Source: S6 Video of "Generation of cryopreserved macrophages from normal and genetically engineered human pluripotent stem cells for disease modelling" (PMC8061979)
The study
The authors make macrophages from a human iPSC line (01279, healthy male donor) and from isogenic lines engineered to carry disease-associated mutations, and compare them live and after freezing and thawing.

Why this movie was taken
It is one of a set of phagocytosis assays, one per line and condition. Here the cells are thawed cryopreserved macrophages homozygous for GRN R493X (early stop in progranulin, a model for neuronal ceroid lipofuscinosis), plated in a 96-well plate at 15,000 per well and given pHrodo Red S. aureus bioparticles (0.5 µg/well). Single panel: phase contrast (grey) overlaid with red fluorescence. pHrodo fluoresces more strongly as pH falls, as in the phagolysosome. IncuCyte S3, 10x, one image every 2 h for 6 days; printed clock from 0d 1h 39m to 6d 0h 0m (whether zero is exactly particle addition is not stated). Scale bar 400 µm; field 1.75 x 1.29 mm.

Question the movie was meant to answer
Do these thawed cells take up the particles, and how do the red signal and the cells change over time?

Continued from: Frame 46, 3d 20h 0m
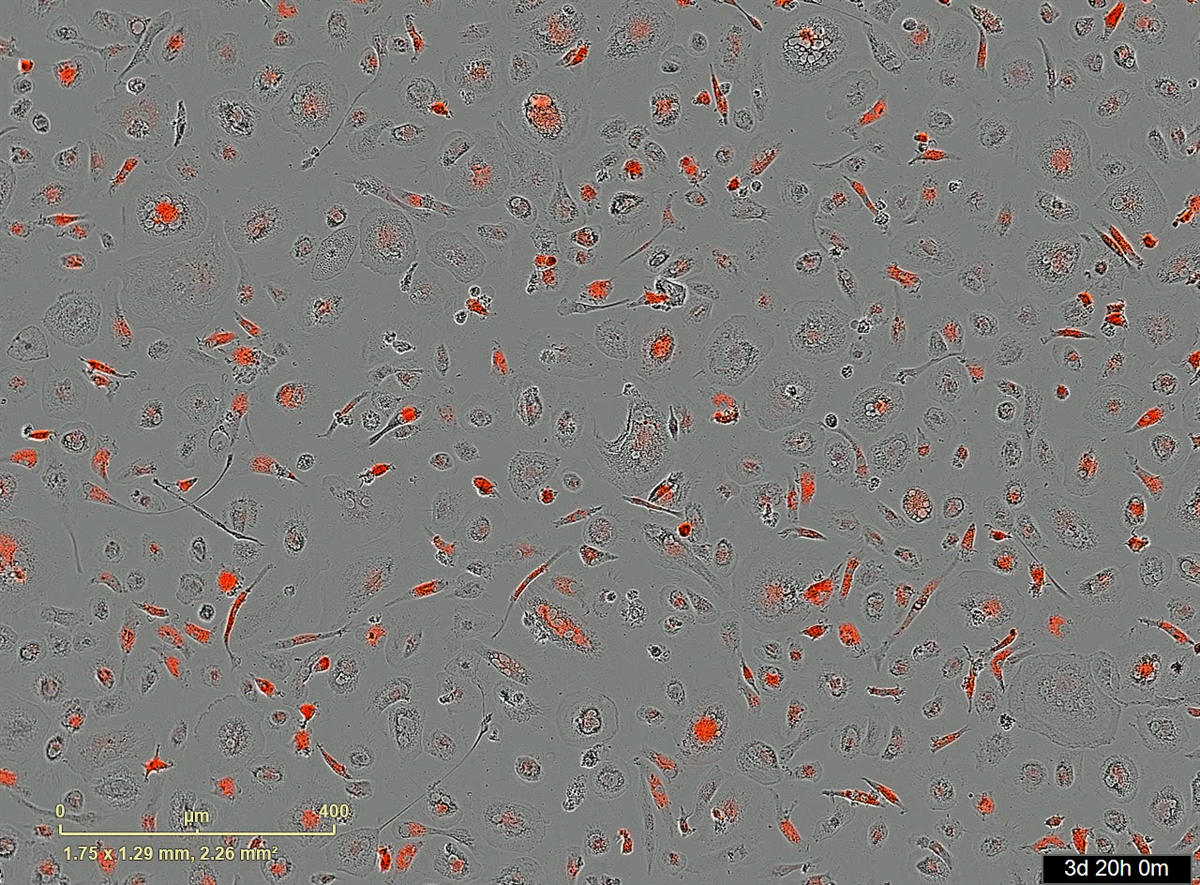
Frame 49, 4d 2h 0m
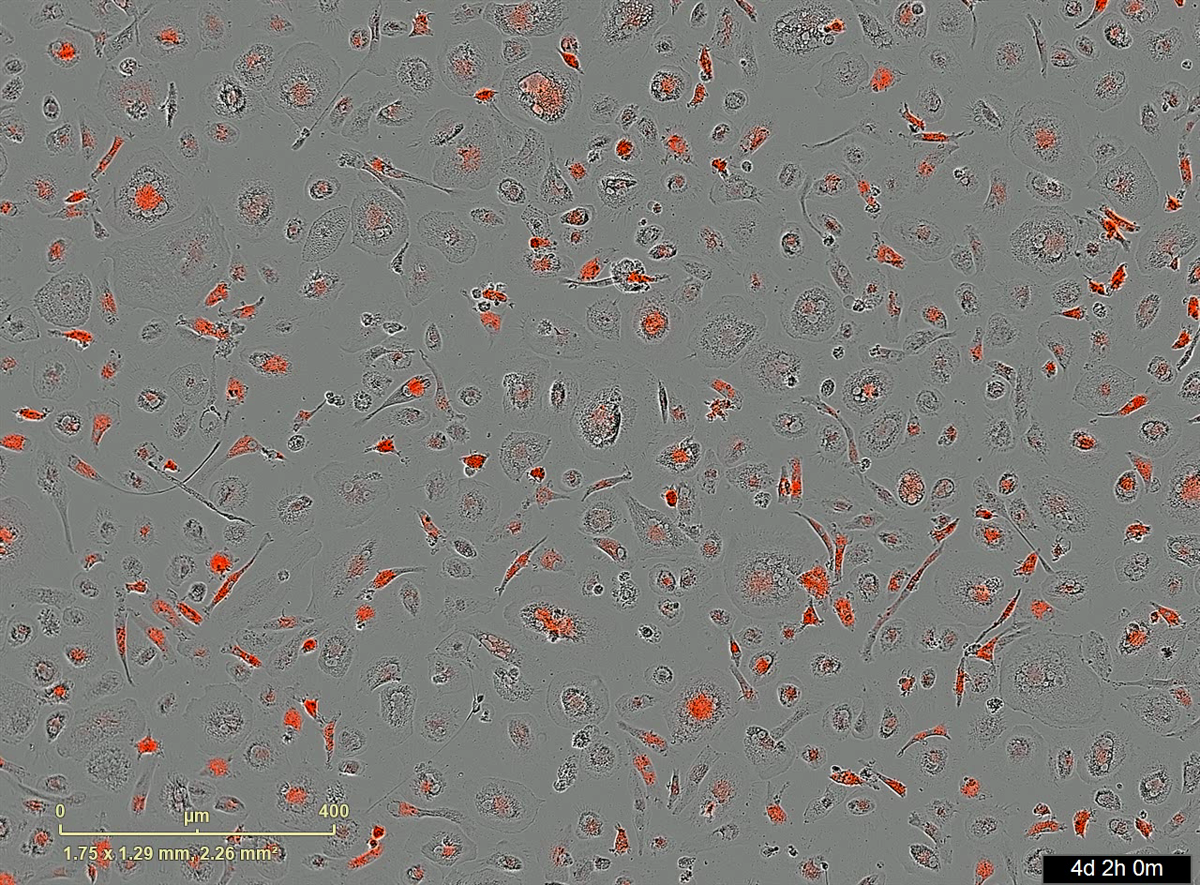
The macrophages still hold acidified cargo and reshape quickly, with no clear new uptake. Beside the star-shaped loaded cell, the newly lengthened spindle thins its rear into a tail of roughly 80 µm by 3d 22h, then releases it and shortens by 4d 0h, and by 4d 2h is an extended spindle again. Slow rear detachment followed by actomyosin-driven retraction would explain this. A compact loaded cell in the packed group meanwhile stretches to about 140 µm by 3d 22h and stays elongated. The round cell remains unenclosed among these moving neighbours.

In mid-field, the granular crescent rounds up by 3d 22h, with clear inclusions distinct again, then contracts into a dense oval. Their return argues against lasting loss of the inclusions; it does not separate vacuole rearrangement from focus change. In another large cell, the clear inclusions ringing the pHrodo patch become indistinct while the patch stays bright, so its acidic cargo seems to occupy separate compartments.

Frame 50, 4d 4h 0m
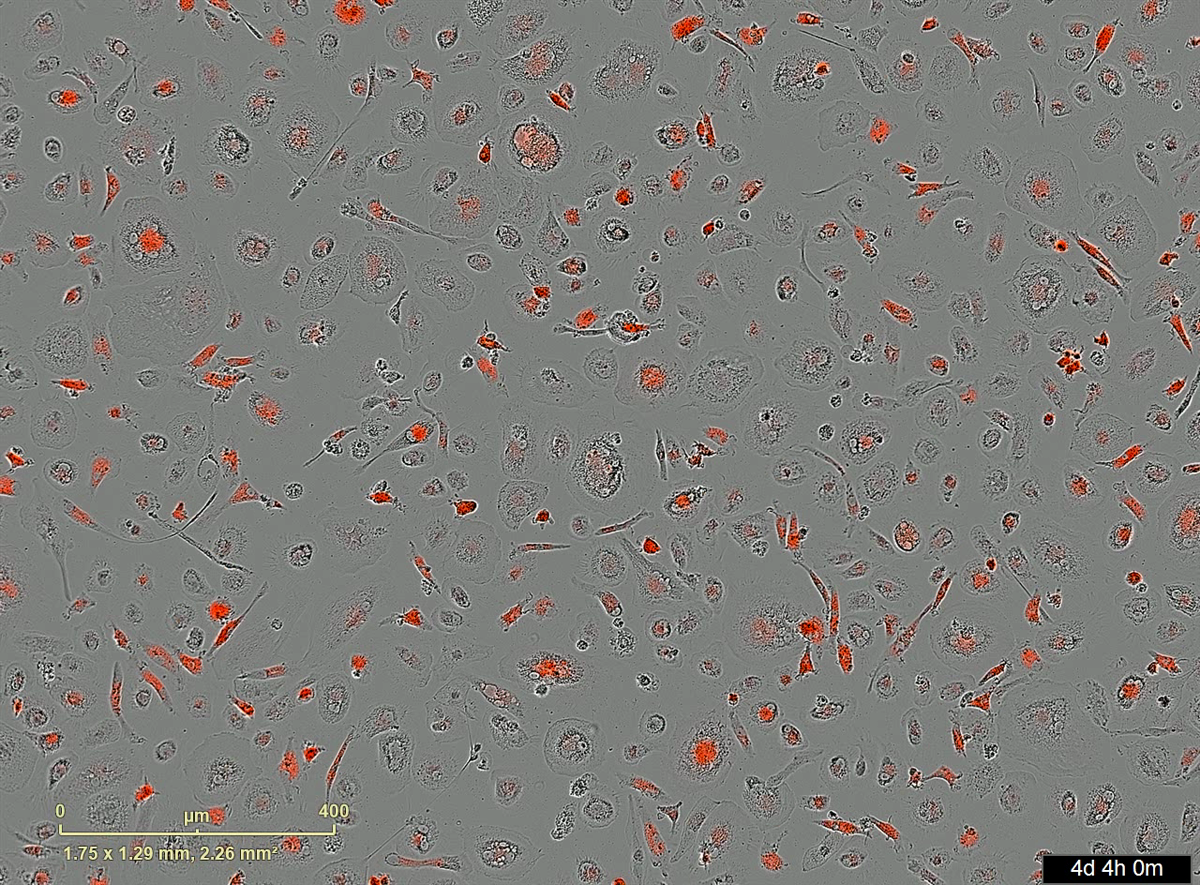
The macrophages still hold acidified cargo and move it by advancing the cell body along an already extended process, with no clear new uptake. Measured against neighbours, because the field jumps by about 60 µm, one loaded cell moves roughly 75 µm along its thin process. It now lies against the small round bodies at the far end, trailing a tail to about where it started. The process therefore probably led and anchored first, with the cell body pulled or pushed along it by actomyosin. Contact with those bodies could be the start of debris uptake, but no enclosure is visible.

A second loaded cell likewise shifts about 35 µm toward the tip of its long process, which is now behind it, and a short spindle near the lower edge lengthens from about 70 to 115 µm. Others are stalled: the curved-tailed cell and the spindle beside the star-shaped cell barely move, so motility is set cell by cell. The round cell remains unenclosed.

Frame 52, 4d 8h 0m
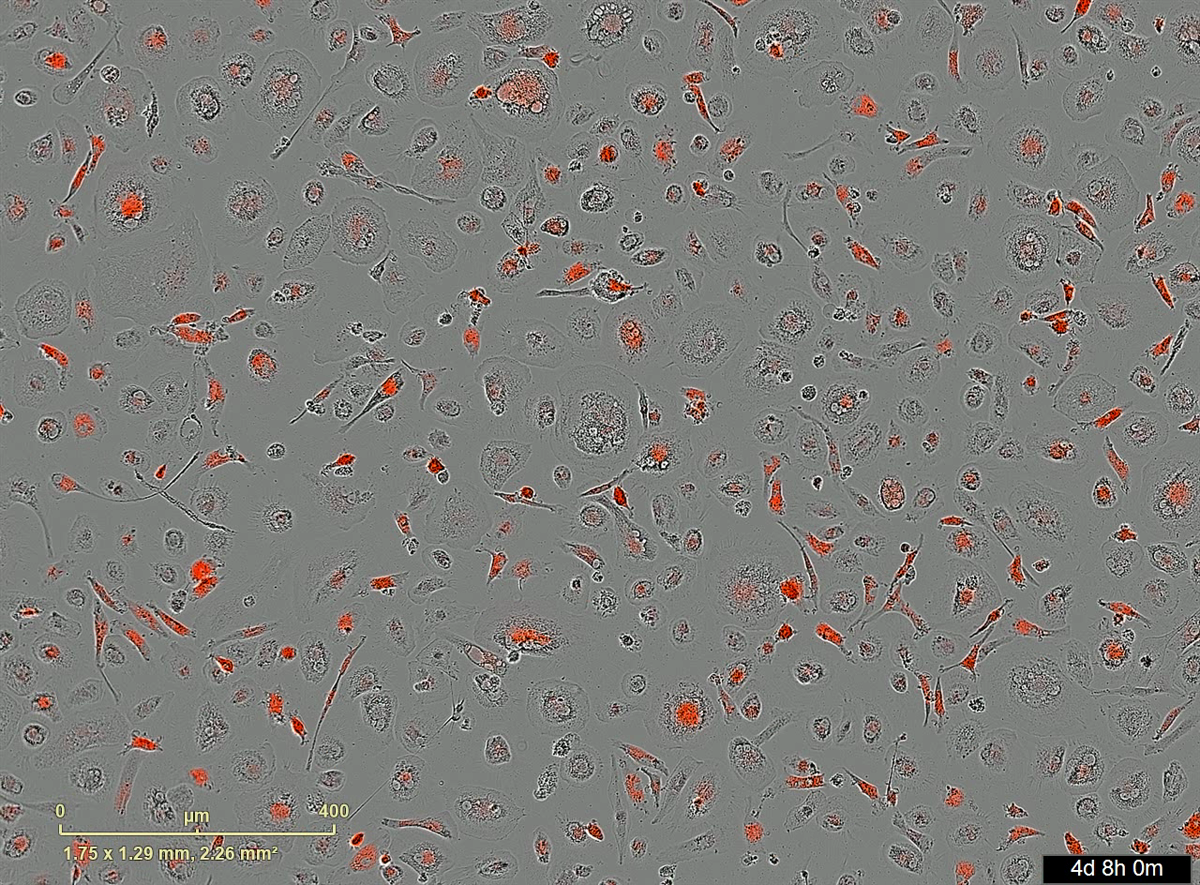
The macrophages keep their acidified cargo while some cells extend and others contract, again with no clear new uptake. The spindle near the lower edge continues lengthening, from about 120 to 200 µm by 4d 8h, becoming thinner as its pHrodo-positive compartments string out along it. Its ends probably pull apart on separate adhesions, carrying or spreading acidic compartments along the cell.

Beside the star-shaped loaded cell, the opposite happens. The spindle withdraws from both ends, shortening to about 90 µm by 4d 6h and becoming a compact body against its neighbour by 4d 8h. Earlier cycles of shortening and re-extension make actomyosin contraction more likely than death; no fusion or engulfment is visible.

The dense mid-field oval re-spreads into a broad, rounded cell by 4d 8h, its clear inclusions distinct again and pHrodo still sparse, so that contraction was reversible too. The curved-tailed cell barely moves relative to its neighbours, consistent with persistent anchorage.

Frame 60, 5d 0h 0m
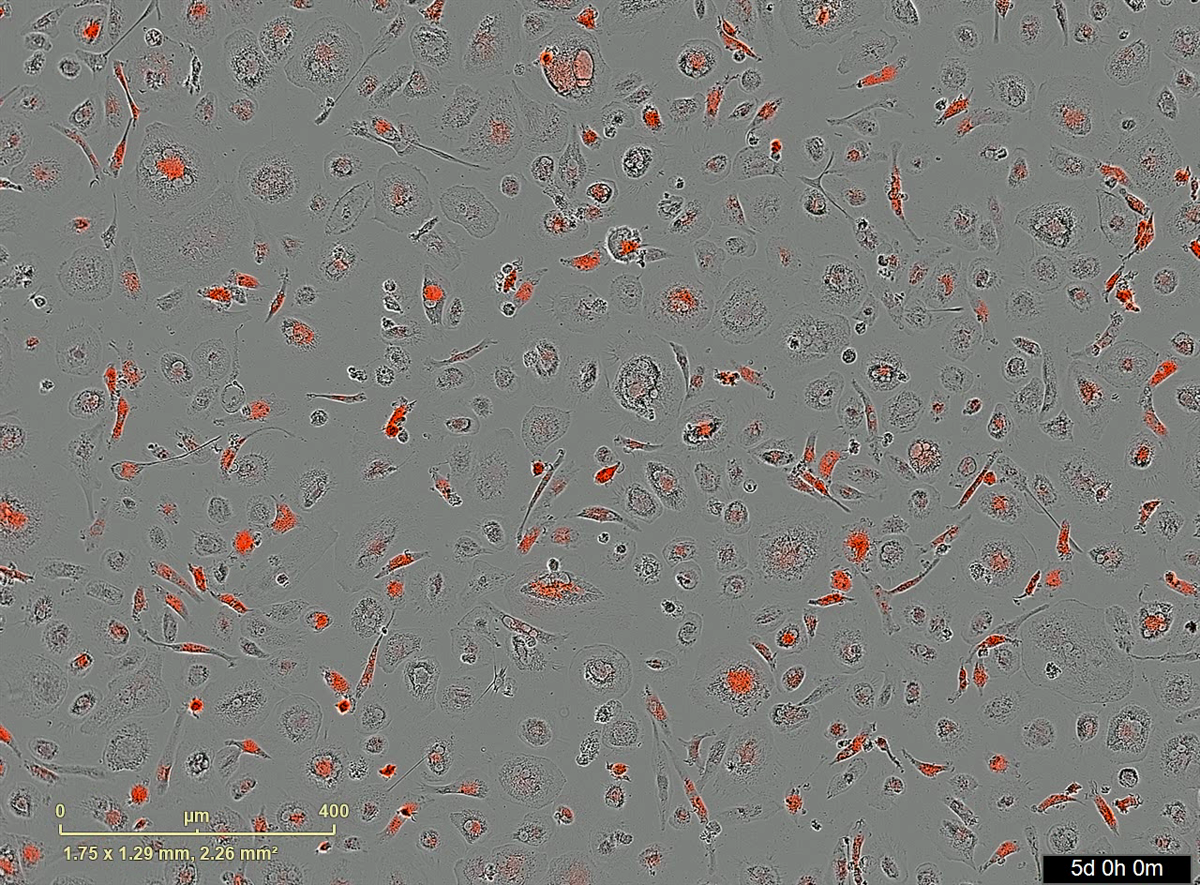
The macrophages still hold acidified cargo, but total pHrodo signal falls by about a tenth between 4d 8h and 5d 0h, and long-standing attachments are giving way. The far arm of the straight process breaks into a short remnant by 4d 14h. A loaded cell beside the star-shaped one stretches until its tip meets the remnant at 4d 16h; by 4d 22h that cell is compact and the remnant gone. It may have been ingested or simply detached. The curved-tailed cell, which had barely moved, advances about 40 µm along its process relative to neighbours, mostly by 4d 14h, as expected if pulled toward an anchored end.

Two loaded cells, about 130 µm apart at 4d 8h, converge into one compact mass by 4d 22h; adhesion or fusion is possible.

The large inclusion-filled cell near the top already has a big smooth inclusion and a smaller one at 4d 8h; they rearrange, and one is about 50 µm long by 4d 14h. pHrodo fills it evenly up to a sharp edge, so a swollen acid compartment is more likely than out-of-focus light. The spindle near the lower edge contracts to about 105 µm by 4d 14h, then re-extends to about 150 µm.

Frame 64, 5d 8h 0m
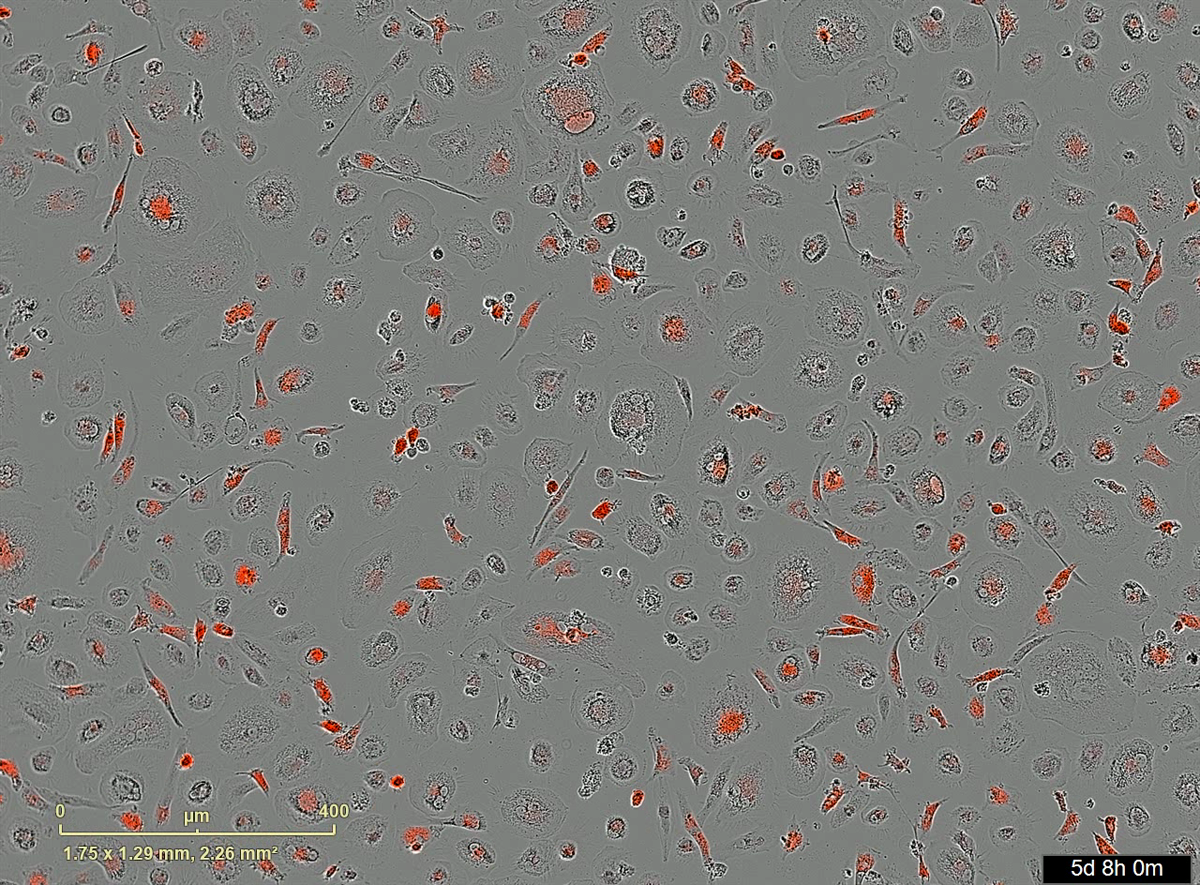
The macrophages still keep part of their cargo acidic while cycling between compact and stretched forms, with no clear new uptake. The compact loaded cell beside the star-shaped one broadens, then elongates by 5d 6h and is a spindle of about 105 µm by 5d 8h. If it did ingest the straight-process remnant, that did not stop it from moving.

Below the packed group, a loaded spindle swings its long axis and reaches a small, dense loaded cell by 5d 6h. By 5d 8h they are apart again, so this looks like brief contact rather than engulfment. The spindle near the lower edge collapses from roughly 160 µm at 5d 0h to about 60 µm by 5d 4h, is broad and ragged at 5d 6h, then puts out new projections by 5d 8h. Adhesion release with actomyosin contraction, followed by renewed actin protrusion, would explain this.

In the large cell near the top, one big smooth inclusion remains distinct, still filled with pHrodo signal, with grains scattered elsewhere. Vacuole fusion, collapse or focus change could all explain the loss of the second.

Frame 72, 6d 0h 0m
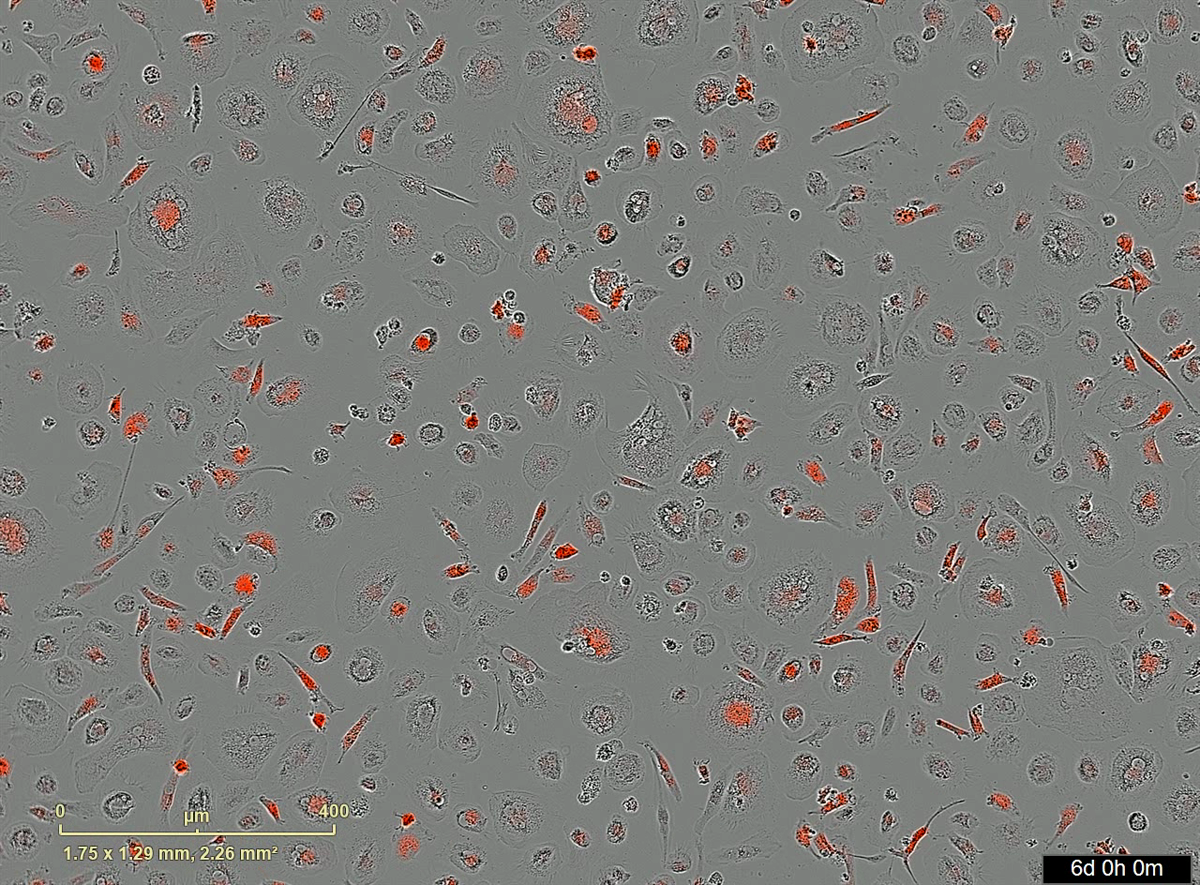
After six days the macrophages still hold some acidified cargo and still remodel, but total pHrodo signal is down to about half of its plateau near 1d 16h. Loss is uneven: several broad, flat cells that were clearly loaded on the first day are now faint, while the star-shaped cell and many spindle or compact cells stay bright. Faster cargo breakdown in flat cells is possible, as is fading that drops already weak cells below detection.

The spindle beside the star-shaped cell shortens by 5d 16h, then broadens into a crescent about 55 µm across by 5d 22h, probably by swapping pole-to-pole adhesion for one wide actin-driven front. A small, round loaded body lying on a pHrodo-poor spindle seems to draw out by 5d 16h into a separate spindle of about 90 µm, so compactness again need not mean death.

A broad loaded cell loses the small round bodies on its surface by 5d 14h and contracts into a bright band by 5d 18h. Ingestion or detachment could explain the loss; the brightening may be only cargo packed closer together.

Thawed R493X macrophages therefore show pHrodo signal consistent with uptake and acidification that lasts for days but declines. Digestion, and any deficit relative to normal or unfrozen cells, remain untested here.

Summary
Thawed R493X macrophages engulf killed bacteria and pass them to acid compartments, where pHrodo brightens. Many cells are already positive at 1h 39m. Total signal then rises by about a third from 4h to 10h, climbs more slowly, and holds a plateau from about 1d to 2d before falling steadily to about half by 6d. Scattered grains gather into perinuclear patches by 4h, and at least one cell brightens as late as 6h, so maturation is staggered. Dark specks between cells, plausibly unengulfed particles, stay numerous through the first day, thin mostly between 1d and 3d, and are down by about 80% at 6d, with no matching rise in signal.

Cargo moves with its carriers and its arrangement changes with cell shape. Spindles extend, shorten and release their tails, as expected from actin protrusion, adhesion turnover and actomyosin contraction. Several compact cells later re-extend, so compactness often did not mean death. Many flat cells become broader and more granular by 4d–6d. The population survives without obvious collapse, though some cells may be lost.

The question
Largely answered for uptake. Early perinuclear pHrodo and the rise over the first day support uptake and acidification by many thawed cells; the signal lasts for days but is not stable. In mouse bone-marrow macrophages, S. aureus particle signal levelled off by about 5h and stayed constant to 24h (PMC5012892), so the rise here is slower. The companion movies of thawed parent-line cells and of never-frozen R493X cells follow the same rise-and-fall, peaking near 16–18h and ending at about 40% and 50% of peak. R493X and freezing therefore cause no gross failure of uptake or acidification, but with one well each the later, longer plateau here cannot be called an effect of either. The cells stay attached, motile and able to change shape throughout. The start of uptake precedes the first frame. The fall could reflect dye breakdown, fading from repeated imaging, release, rising pH or cell loss. Without particle-free or uptake-blocked wells, autofluorescence is not excluded, and digestion is not shown. Progranulin-deficient mouse microglia do have lower cysteine cathepsin activity (PMC7426857), which pHrodo would not reveal.

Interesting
1. Specks thin between 1d and 3d while total signal is flat and then falls. Slow uptake balanced by dye loss, extracellular breakdown or detachment could explain this. I am confident of both trends but not of their cause. An acid-insensitive label, cell-free wells, cytochalasin D and a well imaged only at the start and end would separate these.

2. Some large cells develop big smooth inclusions filled evenly with pHrodo up to a sharp edge; one enlarges around 3d 12h–3d 16h and reaches about 50 µm long. Swollen lysosomes holding dye released from broken-down particles are possible. Other clear inclusions may be vacuoles or the nuclei of fused cells. The filled inclusions are clear; a link to progranulin is a guess. LAMP1, nuclear and membrane stains in isogenic controls would test it.

3. Spindle and compact cells often stay brighter than flat ones. Two flat cells that could be followed lost most of their signal by 6d, while a compact, star-shaped one kept most of its own. This could mean greater uptake or slower degradation in compact cells, or simply thicker cells with packed cargo. My confidence is moderate. Integrated signal per tracked cell, a volume dye and DQ-BSA digestion would distinguish these.

